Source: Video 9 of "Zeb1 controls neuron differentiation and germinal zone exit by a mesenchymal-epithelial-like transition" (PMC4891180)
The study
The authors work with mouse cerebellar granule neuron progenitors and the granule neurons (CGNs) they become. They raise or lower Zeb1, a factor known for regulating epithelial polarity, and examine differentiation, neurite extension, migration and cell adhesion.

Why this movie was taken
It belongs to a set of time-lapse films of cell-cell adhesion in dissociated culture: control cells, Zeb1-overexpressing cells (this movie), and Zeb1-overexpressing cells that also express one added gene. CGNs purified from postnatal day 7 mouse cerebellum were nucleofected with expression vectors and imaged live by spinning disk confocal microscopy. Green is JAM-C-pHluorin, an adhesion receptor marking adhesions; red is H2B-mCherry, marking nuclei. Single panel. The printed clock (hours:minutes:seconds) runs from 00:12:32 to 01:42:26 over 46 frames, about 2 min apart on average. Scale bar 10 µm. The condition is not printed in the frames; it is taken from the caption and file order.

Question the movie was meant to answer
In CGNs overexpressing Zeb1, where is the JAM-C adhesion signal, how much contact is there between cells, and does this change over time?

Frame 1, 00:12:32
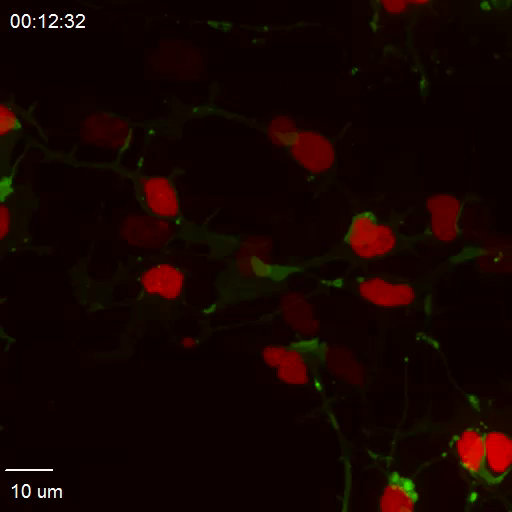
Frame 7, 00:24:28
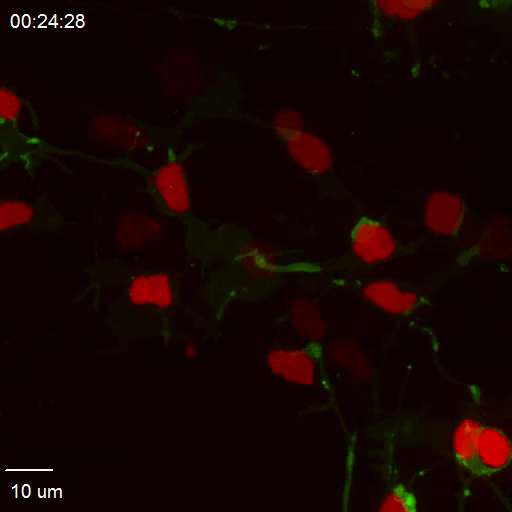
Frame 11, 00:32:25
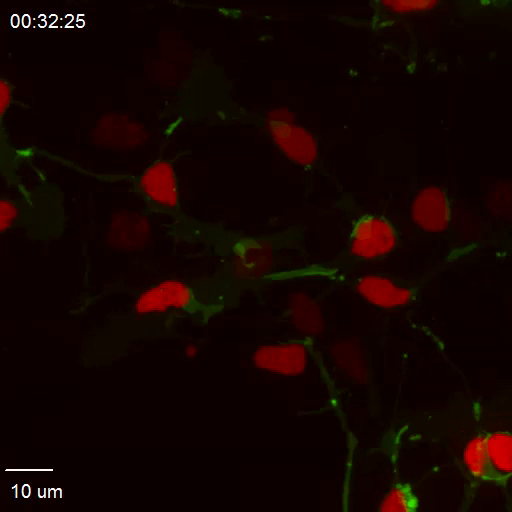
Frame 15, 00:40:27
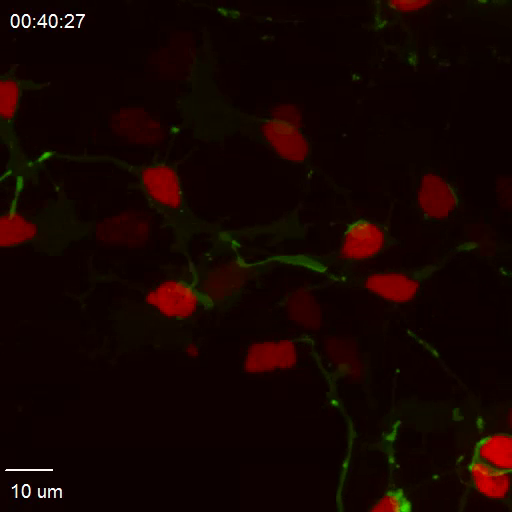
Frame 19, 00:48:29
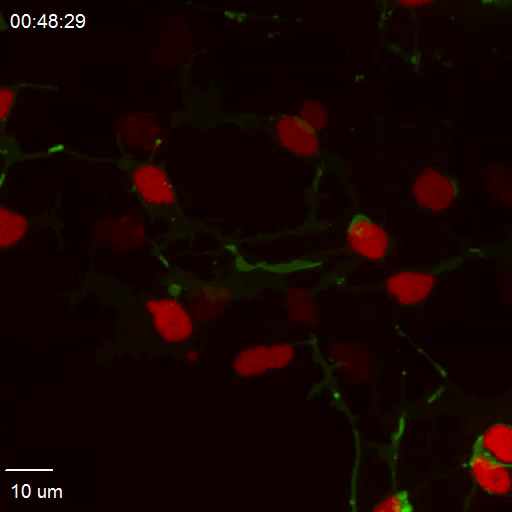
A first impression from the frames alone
A second joined pair turns: the small nucleus swings about 160° around its partner while a JAM-C arc stays at their overlap. The frames show the small nucleus upper left of its partner at 00:12, above it near 00:40, upper right by 00:48 and to its right, slightly below, by 01:30-01:42. By eye this is a steady clockwise sweep of about 160°. A JAM-C line or patch is visible at the overlap in most frames. The notes report only that this pair stays together. The close pair at the right turns in the opposite sense and faster (about 00:30-00:40), so both soma-soma pairs in this sparse field rotate while staying joined. Inference: the two-cell contact may persist because it slips tangentially rather than resisting shear. That would fit weakened but not absent adhesion. Two somata passing at different depths could look the same.

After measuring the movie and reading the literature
Small neuron nucleus swings past a longer neighbour
In one pair of cerebellar neurons with extra Zeb1, a small round nucleus moves from one side of a longer nucleus to the other in 90 minutes, overlapping it on the way; one joined pair in a film with adhesion restored also turns, so the turn does not point to weakened adhesion.

What could not be tested comes first. These films are flat images, so whether the two cells touch, at what heights they lie, and whether a contact slips cannot be determined. The comparison of turning rates that the idea needs was not possible: one film per condition, and pairs chosen by eye.

The first reader saw a small dim nucleus swing around a longer bright one while JAM-C signal stayed at their overlap, and suggested a contact that lasts by slipping under weakened adhesion.

The swing is real in the one pair measured. The axis goes from 147° to -14°, about 160° clockwise. It is not steady: about 75° passes in each of two episodes, 14 and 18 minutes long, separated by a 26-minute pause. During the episodes the centres come within about 4 µm and the nuclei visibly overlap, so I infer that one lies above the other. The bright nucleus does not turn with its neighbour, so the pair is not a rigid rotor. Overall the bright nucleus is displaced further, but in the fast episodes the small one moves as much or more. Two motile cells passing each other describes this best.

Green is present at the overlap in 46 of 46 frames, at 13-33 grey levels, against about 9 on the bright cell's free rim and 2 on the dim cell's. Bright signal elsewhere reaches about 248. The overlap signal is more than those two rims added, and its ratio to the rim, 2.6, is higher than in Videos 10 and 11, about 1.8. That counts against plain superposition and leaves room for a faint real contact. However, green reads zero over single nuclei, so the display is selective and the patch cannot prove a junction. During the pause both nuclei shift together, which also fits attachment.

The link to weakened adhesion is not supported. In 1 of 4 other JAM-C films, with Pard6a restored, an overlapping pair turns 110° before parting. The Chl1 pair turns 87° but is not overlapping, and the Pard3a pair is ambiguous because its dim nucleus changes shape. The control cluster shows no large turn by eye, which would suit the first reader's idea, but it was not tracked. The second pair in the Zeb1 film turns the other way, by eye only.

The passages read and the figures viewed (2, 5, 6, 7, 9) do not report pair turning. Somata translocating past JAM-C adhesions are already described in these neurons, granule cells glide along each other in zebrafish, and cancer-cell doublets swap positions. What is left as new is one measured pair.

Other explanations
1) Adherent doublet with a contact that slips because adhesion is weakened, about 15%. For: persistent green, overlap-to-rim ratio 2.6 (23/9) against about 1.8 in Videos 10 and 11 (60/34, 71/39), the joint pause, and no large turn seen in the control cluster. Against: the joined pair in the Pard6a-restored film also turns 110°; absolute green is low; no rate, shear or membrane test.
2) Somata at different heights without contact, the green being the bright cell's margin over the dim nucleus, about 15%. For: overlap of nuclei; almost no green rim on the dim cell; green reads 0 over single nuclei, so the display is selective. Against: shared movement in frames 18-31 and green above the rim sum.
3) Rigid doublet rotation, about 3%. Against: changing distance and no matching long-axis turn.
4) Drift or field rotation, about 2%. Against: debris does not follow and the right-hand pair turns the other way.
A rounded or dying small cell is compatible with several of these and is not excluded.

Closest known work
Nearest: PMC4289176 (opened), JAM-C-pHluorin in migrating granule neurons, with plaques at the soma and the soma translocating past adhesions. Same probe and cell type; no nuclear pair angle in the passages read and no Zeb1.
PMC8491951 (opened): MDA-MB-231 doublets rotate by continuous position swapping, not rigidly. Same geometry; different cell, sustained and periodic.
PMC2766073 (opened): zebrafish granule cells glide along one another. Same kind of motion; in vivo.
PMC11469462: abstract only.
Left as new: only the measured angle of one Zeb1 pair.

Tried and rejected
Phase correlation was dominated by moving cells and not used for correction. The debris search in a check used a wrong box; a check replaced it. A check failed on an empty region; a check replaced it. Fits at frames 13, 35, 36 rejected. In Video 10 late angles (distance up to 98 px) describe a parted pair. Video 11 fit distorted by nuclear shape change; Video 12 pair not overlapping. The right-hand Video 9 pair and control pairs were not fitted. My earlier claim that the bright cell makes most of the swing was narrowed: it holds for net displacement only, not within the fast episodes.

